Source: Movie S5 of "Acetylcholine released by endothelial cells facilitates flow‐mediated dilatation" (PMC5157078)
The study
The authors image calcium in large fields of endothelial cells (the inner lining) of intact rat arteries, cut open and pinned flat with the lumen side exposed, to study how the endothelium responds to fluid flow and to chemical signals.

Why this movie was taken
It is a baseline recording, without flow or any other stimulus, from a mesenteric artery of a male Sprague-Dawley rat. Cells are loaded with the calcium indicator Cal-520/AM (brighter when calcium rises). Left panel: raw wide-field fluorescence in grey, with a clock in seconds. Right panel: binary image of the same recording, in which pixels that an automated analysis assigned to a calcium event are coloured on black. Pixels of a single event from a single location share one colour; colour does not show intensity. The recording is about 60 s, acquired at 10 Hz; the printed clock runs from 0.0 to 58.8 s. Scale bars 50 µm.

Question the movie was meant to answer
What calcium activity, if any, is there in the endothelium without stimulation, and where, how large and how lasting is it?

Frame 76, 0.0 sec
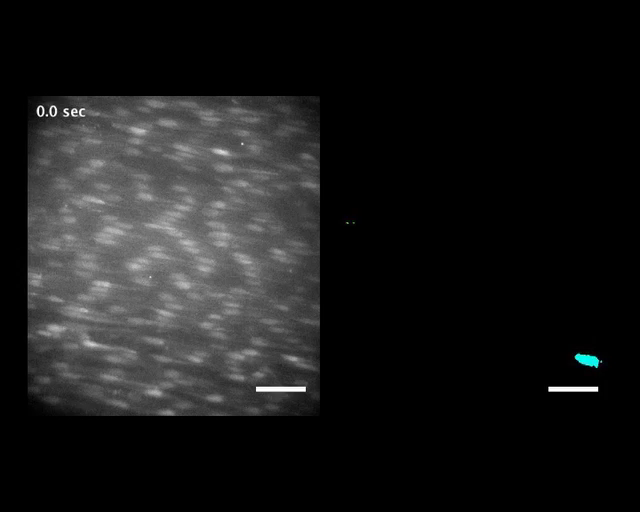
The endothelium here is a single sheet of thin cells lining a mesenteric artery, held flat on its own vessel wall. The cells lie parallel, presumably along the former direction of blood flow. Each bright oval is probably a nucleus and the thicker cytoplasm around it, where Cal-520 gives more signal even at resting calcium, so static brightness alone does not mean activity.

In endothelium generally, cytosolic calcium rises when IP3 receptors release it from the endoplasmic reticulum or when plasma membrane channels such as TRPV4 admit it; pumps then clear it. The rise drives nitric oxide synthesis and opens calcium-activated potassium channels, both of which relax the underlying smooth muscle. Gap junctions can carry signals between neighbours. With no flow or agonist applied, this recording asks what the cells do by themselves.

At the start most of the sheet is quiet, but not all of it. One patch near the edge of the field, roughly 25 by 12 µm, is already scored as active and coincides with a bright cell in the raw image. That fits a rise within one cell or part of it, though its onset was missed. Two specks a micrometre or so across could be very local release or detection noise. The boxed region shows no event.

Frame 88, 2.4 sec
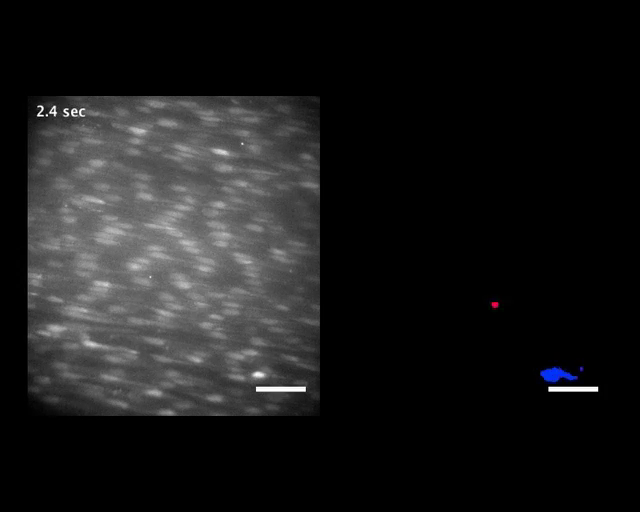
The endothelium produces brief, separate calcium rises without stimulation, and one is ending as another builds. In the first cell the scored area shrinks to a remnant by 1.2 s and is gone by 1.6 s, as expected when pumps bring calcium back down. A second cell, about 35 µm away, starts as a speck at about 0.6–0.8 s, then expands to roughly 35–40 by 13 µm by 2.4 s while its raw Cal-520 signal brightens sharply. That signal reaches half its rise within about 0.2 s along the whole cell, so much of the slower growth in scored area is probably a cell-wide rise crossing the detection threshold bit by bit. Quick spread through the cell from one release site, recruiting neighbouring IP3 receptors, still fits.

The second event begins apart from the first and later extends toward it, so no wave is seen crossing between them; a gap-junction signal cannot be excluded. A third site, about 7 µm across, has just appeared farther away. The two early specks vanished within 0.4 s without growing, which favours noise or very brief release.

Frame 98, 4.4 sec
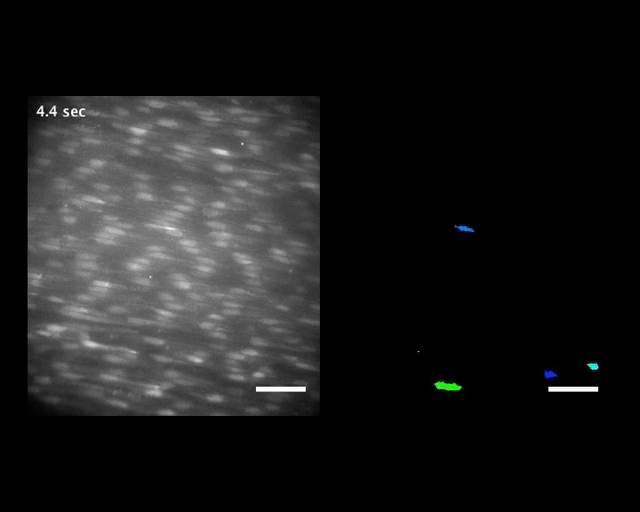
Individual endothelial cells take turns raising calcium, each on its own schedule, while most of the sheet stays quiet. The small third site grows within 0.4 s to about 25 by 17 µm, fragments by 3.8 s and is gone by 4.4 s. The second cell falls more slowly: its Cal-520 brightness fades and its scored area shrinks to about 12 µm, more than 3.5 s after onset. Rapid growth with slower loss suggests regenerative release, perhaps through IP3 receptors, followed by pumping, though thresholded area is not concentration.

A site scored at 2.8 s stays under about 20 µm and fades. By 3.8 s two others have started, and they lengthen along the cell axis to about 27 and 19 µm as their raw signals brighten. Small rises near the field edge occur at two sites about 16 µm apart, possibly in neighbouring cells. Elsewhere, new sites appear tens of micrometres from active ones with no front between them, favouring local triggers over a spreading wave, although an undetected messenger could link them.

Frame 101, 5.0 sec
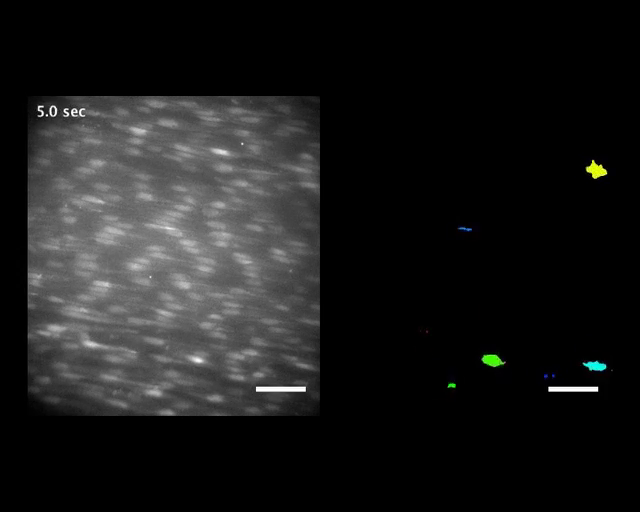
Different cells are again at opposite phases of their calcium cycle, so the resting endothelium keeps a few cells active rather than firing as a sheet. Near the lower edge, a new rise starts as a speck at 4.6 s and by 5.0 s covers about 25 by 12 µm, while the raw Cal-520 signal over that cell brightens clearly. About 50 µm away, an earlier event breaks up from 27 to about 8 µm, presumably as pumps and reuptake outpace release.

The site nearest the side edge doubles to about 23 µm long, while another about 43 µm from it dwindles to specks. No front is scored between them. Far from these, a further site reaches about 20 by 18 µm within 0.4 s. Its scored patch is as wide as it is long, but its Cal-520 signal rises by about half in a single elongated core along the cell axis, so one cell is the likelier source.

One site stays near 6 µm and almost vanishes within 0.4 s, perhaps local release that failed to recruit its surroundings.

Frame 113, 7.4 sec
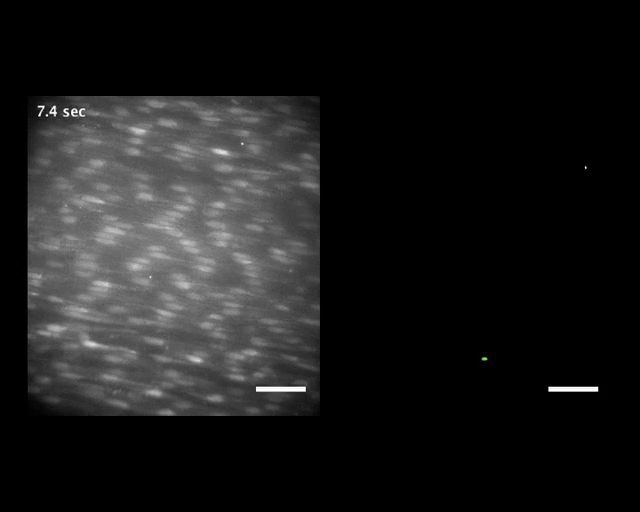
The active cells now lower their calcium, no new rise of comparable size starts, and the sheet's scored activity falls almost silent by 7.4 s. Two cells more than 200 µm apart follow similar courses: each scored area reaches about 30 µm long by 5.4–5.8 s, then shrinks to a speck or a 5–6 µm remnant. Growth took about a second and decline nearly two, consistent with a self-limiting burst of release outlasted by pumping and reuptake. With nothing scored between them, the shared timing is probably chance, as is the lull if cells fire independently.

Silence in the scored area does not mean resting calcium. The lower cell's Cal-520 signal has fallen from about 1.6 to 1.3 times its resting level by 7.4 s, so it is still clearly raised while only a last patch toward one end counts as active, perhaps near a release site or where the signal is strongest. The side-edge event is gone by 6.6 s. Elsewhere, a tiny speck flickers at one spot, either repeated local release or noise.

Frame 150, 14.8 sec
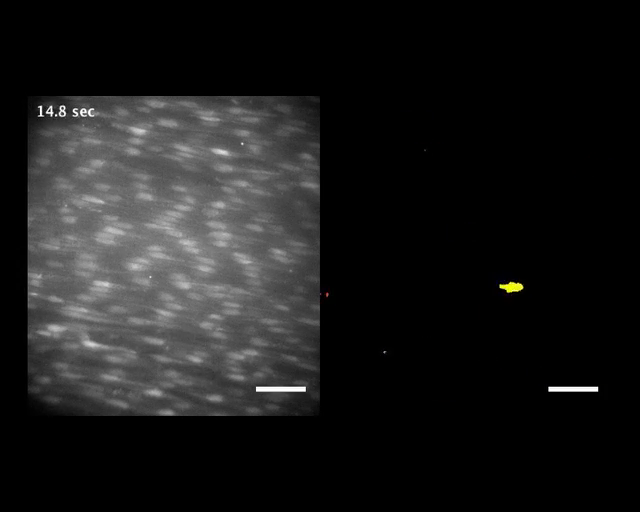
The lull breaks as new cells raise calcium and two earlier ones fire again in full. The largest event is in an upper cell: by 8.6 s it covers about 38 by 20 µm with a bright Cal-520 flash, still spans over 30 µm at 9.8 s, then shrinks to about 8 µm by 11.0 s. A second upper cell about 75 µm away starts at 10.6 s and flashes across 32 µm, with no scored front between them.

Between 11 and 12.2 s the side-edge cell active at 5 s, and the cell higher up that edge whose event had dwindled to a speck at 7.4 s, flash again in the same places, each reaching about 30 µm. A full repeat after six to seven seconds fits stores and IP3 receptors recovering between releases.

The lower cell behaves differently. Its remnant re-expands to about 20 µm at 8.2 s, vanishes by 9.8 s and returns weakly from 10.0 s, but Cal-520 there never falls back to rest, so partial release on calcium hovering near threshold is likelier than a fresh cycle.

A central site grows from a 4 µm speck to about 24 by 10 µm within 1.2 s. At the opposite side edge a weak rise builds slowly, and its scored patch stays under 20 µm.

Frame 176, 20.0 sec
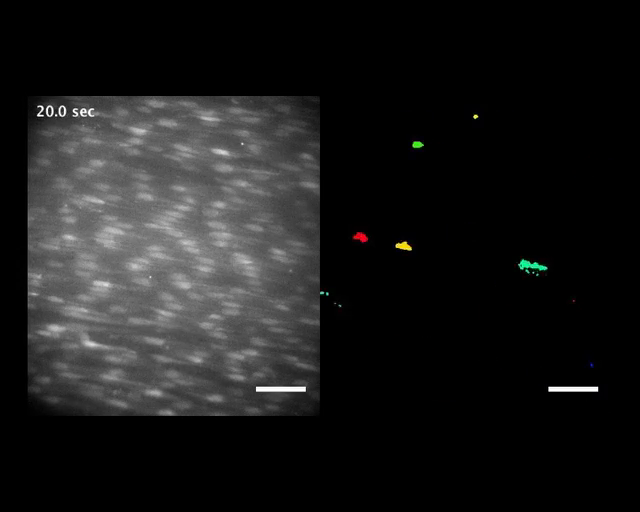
The endothelium passes through a second lull, then several well-separated cells raise calcium within about two seconds, some of them cells that have fired before. The 24 µm event shrinks to about 10 µm by 15.6 s and has cleared by 16.6 s. A lower site spreads around an earlier speck to about 18 µm and clears, and by 17.4 s only a roughly 10 µm site near a corner remains. Lulls at 7.4 and 17.4 s could suggest a rhythm, but two gaps among independently firing cells prove nothing.

The second upper cell, last active at 11–13 s, fires again from 18.0 s, and the side-edge cell does so at 19.0 s. Both repeats are weaker than the last: Cal-520 rises by roughly half to two-thirds as much, and the side-edge patch stays near 14 µm. Partly refilled stores, or less IP3, would explain that.

The largest new rise reaches about 22 µm at 19.2 s, then stretches to 29 µm along the cell axis while breaking into fragments. It lies about 30 µm from the cell that cleared over two seconds earlier, with no front scored between them, so local triggering remains likelier than a wave. Two cells 43 µm apart then reach about 16 µm, one growing from a speck.

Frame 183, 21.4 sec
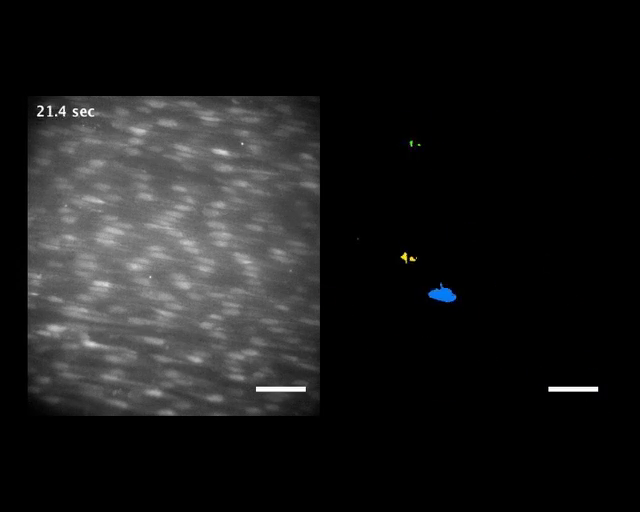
The endothelium clears several rises while one new cell builds, and one event shows the first hint of possible spread between neighbours. Of the two cells 43 µm apart, one shrinks and is gone but for a faint speck by 21.4 s. The other lengthens to about 22 µm, then breaks up at 20.6 s as a second patch appears roughly 12 µm to its side, across the cell axis, and reaches about 20 µm by 21.0 s. That offset is about one cell width, and Cal-520 shows two separate cores with a dimmer gap, the second peaking about a second after the first, so these are probably two neighbouring cells. Calcium or IP3 may have passed through gap junctions, but chance firing of the neighbour would look the same.

The new rise, nearly 50 µm farther on, starts as a speck at 20.6 s and fills about 29 by 15 µm within 0.8 s, with no scored bridge, fitting local regenerative release. The upper cell's event peaks near 22 µm, then fragments. Two sites under 10 µm last less than a second without recruiting the rest of their cells.

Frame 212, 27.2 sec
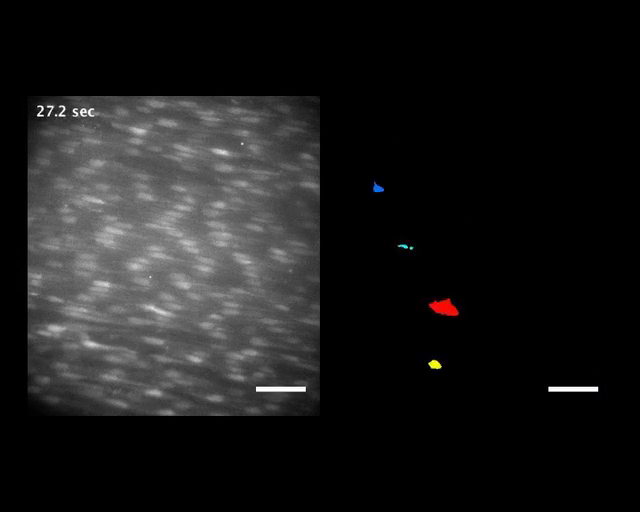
The endothelium goes through a third quiet spell, then four separate cells raise calcium within a second. The large rise stretches to about 37 µm by 22.0 s, breaks up from 22.4 s, is a speck at 23.4 s and has cleared by 24.2 s. For the next two seconds activity is almost confined to the same lower cell that fired strongly at 5 s: a patch about 10 µm long at 24.2 s, a speck at 25.2 s and back at 26.2 s. Its Cal-520 signal rises by only about a fifth and stays up between the two patches, so this looks like weak release that fails to build into another full response.

Between 26.2 and 27.2 s the strongest new cell reaches about 31 by 17 µm with a clear Cal-520 flash. It lies about 13 µm to the side of the cleared cell, so it is probably a neighbour. Its Cal-520 stays at rest until 26 s, several seconds after the neighbour's peak, which argues against direct calcium diffusion through gap junctions, though a slower messenger could link them. The other three sites are smaller (11–15 µm) and more than 50 µm apart with nothing scored between them; coincidence or a shared trigger could explain their timing.

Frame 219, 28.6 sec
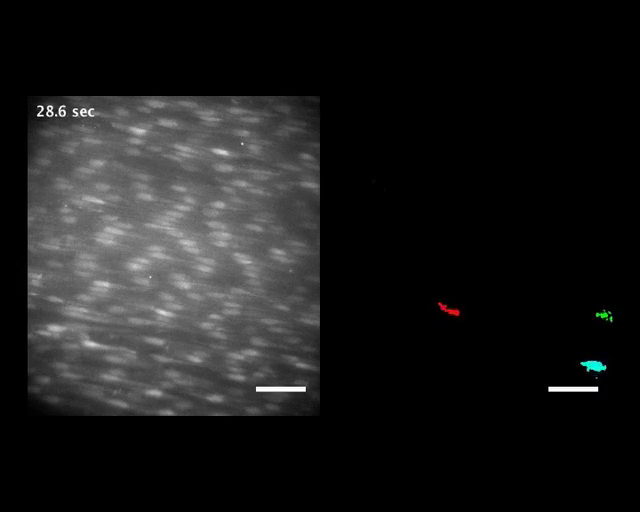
The four active cells shut their calcium rises down at different rates while two others start, so the endothelium's activity moves to other places rather than dying away. The strongest cell lengthens to about 35 µm along its axis by 27.8 s, then narrows and shrinks to a thin strip of 22–25 µm as its Cal-520 signal dims. The strip lies toward one end, probably because release persists longer there or because the thicker part of the cell stays above threshold.

The three weaker sites clear sooner, within a second or so of their largest extent. The uppermost reaches about 20–25 µm before breaking into specks, which looks like smaller bursts that pumps quickly overcome.

At the side edge, a cell goes from a speck at 27.4 s to about 20 µm at 28.2 s and is already fragmenting. About 52 µm from it across the cell axis, the side-edge cell that fired near 5, 12 and 19 s fires again from 28.0 s, reaching about 25 µm with a strong Cal-520 flash. Its rest of about nine seconds, and a response as strong as the one near 12 s, suggest the weak rise at 19 s left stores time to recover. With nothing scored between the two, independent triggering remains likelier than a wave.

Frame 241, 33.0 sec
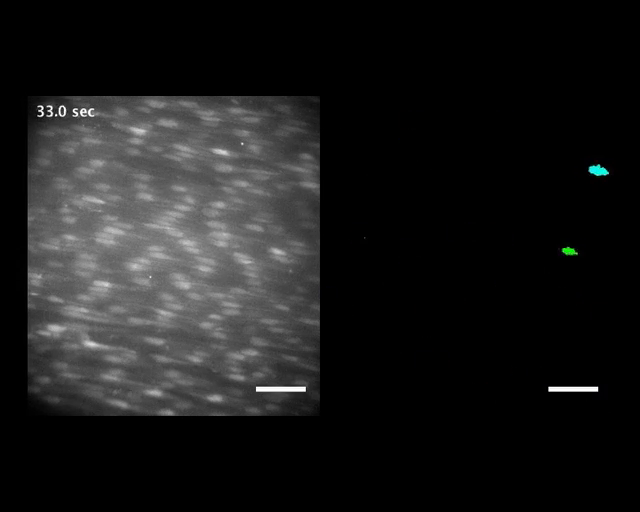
The resting endothelium keeps handing calcium activity from cell to cell, including one that has fired twice before, without the near-silence seen earlier. The cells active at 28.6 s finish clearing: the strip falls to specks by 29.4 s and its Cal-520 signal dims, while the lower side-edge event shrinks to about 12 µm and is gone by 30.0 s.

The largest new rise, near the lower edge, expands from a 4–6 µm speck at 29.4 s to about 24 by 12 µm by 30.0 s, holds that size at 30.8 s and is in fragments by 31.6 s. This again fits rapid regenerative release followed by a slower decline. Another lower cell, about 90 µm away, builds from a speck at 31.4 s to about 20–25 µm at 32 s and clears by 33 s. Several other sites stay under about 15 µm, most of them briefly, presumably failing to recruit the rest of their cells.

By 33.0 s, two cells about 86 µm apart are active. One, near 15 µm long, has been scored for over a second. The other reaches 20 µm within 0.4 s in the same place as the upper side-edge rises near 5 and 12 s, so this cell is firing for a third time. With nothing scored between the two, separate local triggers remain likeliest.

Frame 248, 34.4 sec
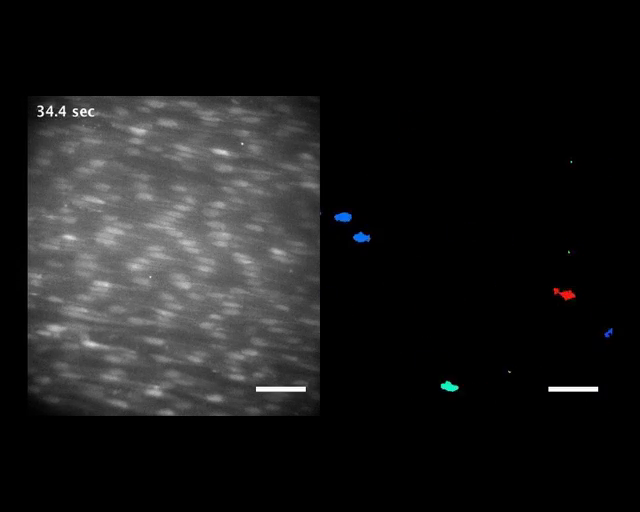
The resting endothelium passes activity to other cells again, and two cells about 28 µm apart fire in close sequence. The first begins as a speck at about 33.0 s, reaches about 17 µm by 34.0 s and brightens clearly in Cal-520; it is the same cell that was active near 20 s. It is still active when the second appears at 34.2 s and fills about 17 µm within 0.2 s. That order and spacing allow a signal through gap junctions, but no rise joins them in the raw signal either, and the first cell fired before without this partner, so coincidence remains possible.

Meanwhile, the two earlier cells clear at different rates: the upper one falls from 20 µm to fragments by 33.8 s, while the other lingers as a speck at 34.4 s. About 43 µm from the latter, another cell grows from a speck to about 22 µm in a second. Near the lower edge, the cell that fired at 4 s fires again, expanding to 18 µm within 0.2 s, whereas a site about 60 µm away stays under 10 µm for about a second, then fades. Rapid regenerative release and local release that fails to spread probably coexist, perhaps reflecting differences in IP3 or store loading.

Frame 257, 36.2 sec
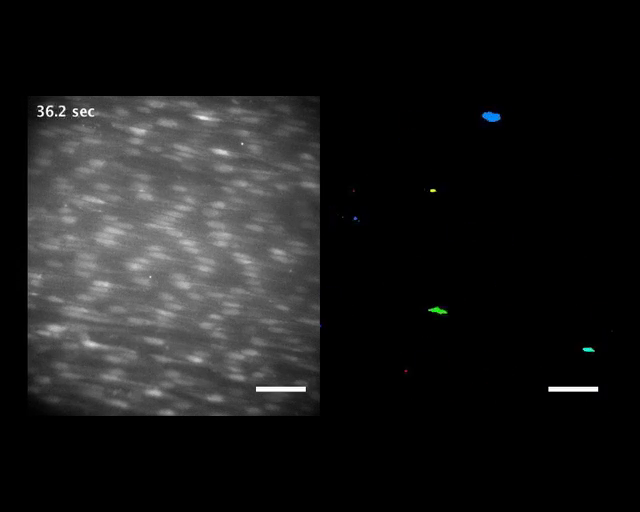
Resting endothelial cells keep firing in short bursts, and three of the rises here come from cells that have fired before. As the first cell of the close pair breaks up by 35.0 s, the second spreads along its axis to about 27 by 12 µm, then fragments and is specks by 36.2 s. About 27 µm farther across the sheet, but off the line joining the pair, a small site appears at 35.0 s and never fills its cell. A fading signal through gap junctions could give that order; with no rise joining them, chance fits as well.

The lower-edge event reaches about 25 µm and vanishes within 0.4 s. About 49 µm away, the lower cell that was active at 5 and 25 s rises weakly again; it loses its scored patch by 36.2 s yet still looks brighter in Cal-520, so calcium outlasts the scored event.

New rises then start far apart. The second upper cell, quiet since about 20 s, flashes for a third time and spans 18 µm within 0.4 s, as strongly as at 11 s, so a long rest may restore its full response. A lower-central cell, probably the one that fired at 27 s, grows from a speck to 19 µm. Another site stays near 10 µm, probably local release without recruitment.

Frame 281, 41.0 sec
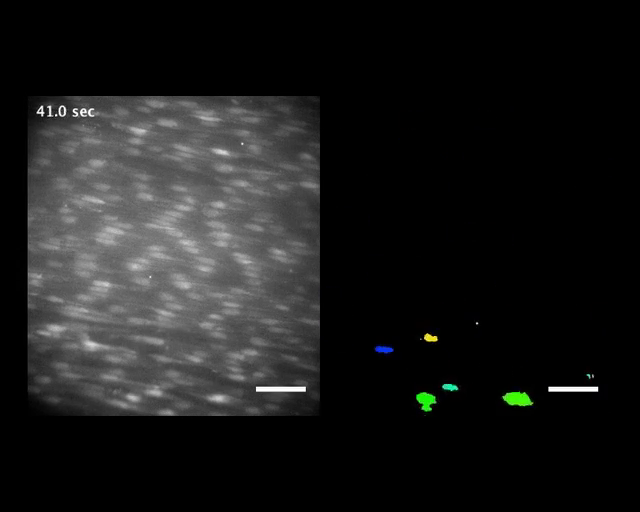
The resting endothelium nearly falls quiet again, then fires in a lower cluster. The upper cell lengthens to about 30 µm by 37.0 s as its Cal-520 signal brightens, then fragments and clears by 39.4 s. A cell near the side edge switches on within 0.8 s, reaches about 27 µm, then takes nearly two seconds to shrink to about 8 µm and clears by 40.2 s, repeating the fast rise and slower pumping.

One lower site stays under about 15 µm for over two seconds, probably repeated local release without recruitment.

By 40.2 s a new lower cell is active, and four more sites join within 0.8 s. The strongest, about 92 µm away, fills roughly 30 by 15 µm and brightens clearly; it is the lower-edge cell that fired at 30 s. Another, about 27 µm from the first, fired at 4 and 34 s, and a third place was active at 16 s. A cluster drawn largely from cells that fire anyway needs no shared trigger, though one is possible, and nothing bridges the sites. The first event is as wide across the cell axis as it is long, and by 41.0 s it has a side lobe lying where a lower cell fired alone at 32 s, so it probably includes that neighbour.

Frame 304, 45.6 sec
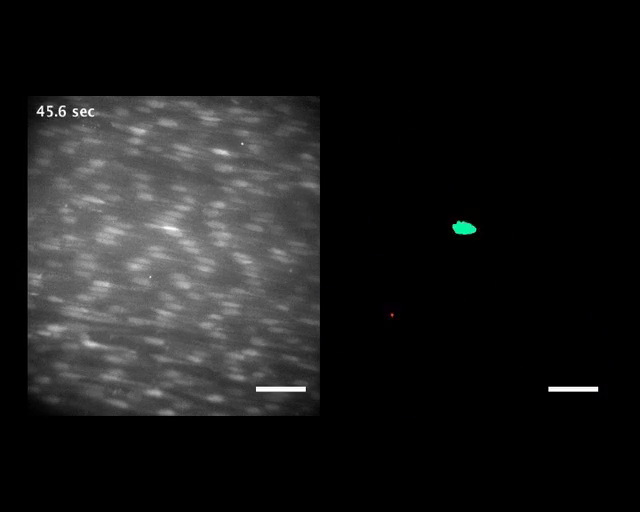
The lower cluster of cells shuts down, leaving the endothelium almost silent at 44.0 s, before a central cell fires strongly on its own. The strongest cluster cell fragments by 41.8 s and is a speck by 42.6 s. Its neighbours clear over the same period, so a shared trigger, if there was one, did not keep the group active.

The event with a side lobe gives the better hint of spread. By 41.8 s its patch spans about 26 by 20 µm, and Cal-520 resolves two cores about 9 µm apart across the cell axis: the first peaks near 40.6 s, the second about a second later. These are probably adjoining cells, so calcium or IP3 may have passed between them. But the second cell fired without the first at 32 s, so chance is not excluded.

The upper cell, nearly 300 µm from the cluster, fires a fourth time, reaching about 30 µm by 42.2 s and clearing by 44.0 s. The side-edge cell returns too, from 42.6 s, to about 20 µm. A lower-central site grows more slowly, from 8 to about 18 µm, then collapses. By contrast, the central cell, only weakly active at 4 s, goes from nothing scored to about 24 by 14 µm within 0.8 s, with a bright Cal-520 flash, fitting regenerative release.

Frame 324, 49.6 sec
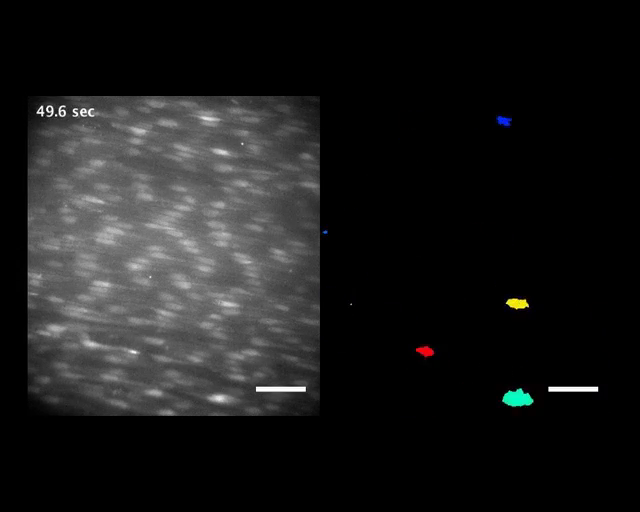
Resting endothelial cells fire at clearly different speeds here: two build calcium over about two seconds, while two others cross threshold within 0.6 s. The central cell's event extends to about 33 µm along its axis by 46.2 s, narrows to a strip, then clears by 48.2 s. Another cell, nearly 100 µm away along the axis and active before at 20 and 34 s, reaches about 25–30 µm and clears in parallel, with no rise between them.

The slow risers weaken my general picture of fast growth and slower loss. The upper cell, firing for the fifth time and only about five seconds after its last response, starts from calcium still above rest. Small patches come and go from 46.6 s before it fills about 32 µm by 49.0 s, then shrinks to 14 µm within 0.6 s although its Cal-520 signal stays bright. A lower cell starts as two specks about 5 µm apart that become one 23 µm patch, perhaps from gradual recruitment of neighbouring release sites.

By contrast, the lower-edge cell fires a third time and fills about 31 by 17 µm between 49.0 and 49.6 s with a strong flash. Another, roughly 100 µm away and seen active at 3 s, reaches 18 µm. Different IP3 levels or store loading could explain these speeds.

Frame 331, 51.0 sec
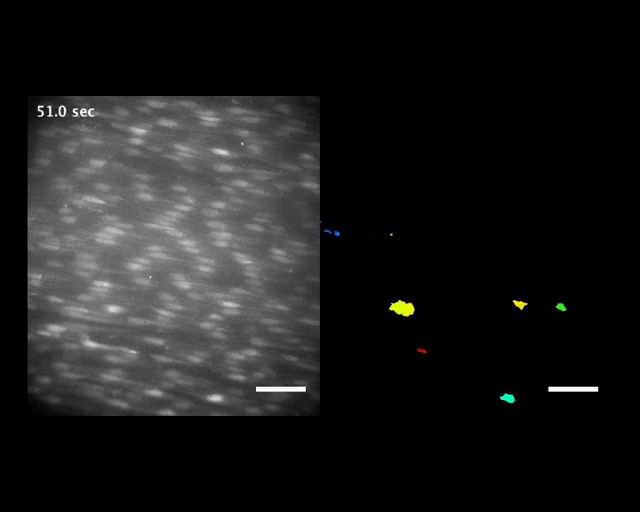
Endothelial cells that started calcium rises at different speeds now clear them, and rise speed does not predict clearance. The slow upper riser falls to a speck by 50.0 s and is gone by 50.8 s as its Cal-520 signal dims, while the slow lower cell still spans about 14 µm at 51.0 s. The fast lower-edge cell lengthens to about 35 µm, then fragments, leaving a bright 15 µm remnant toward one end. Release duration and pump or reuptake capacity therefore probably vary between cells, though thresholding blurs the comparison.

A new cell grows from about 8 µm at 50.0 s to 25 by 16 µm by 50.6 s with a clear Cal-520 flash, fitting regenerative release. About 50 µm away along the axis, a site that started slightly earlier stays near 10 µm and fades by 50.6 s, probably failing to recruit its cell. With nothing scored between them, the order alone does not show signalling. Another small site begins at 50.8 s, about 40 µm from the slow lower cell, again without a bridge.

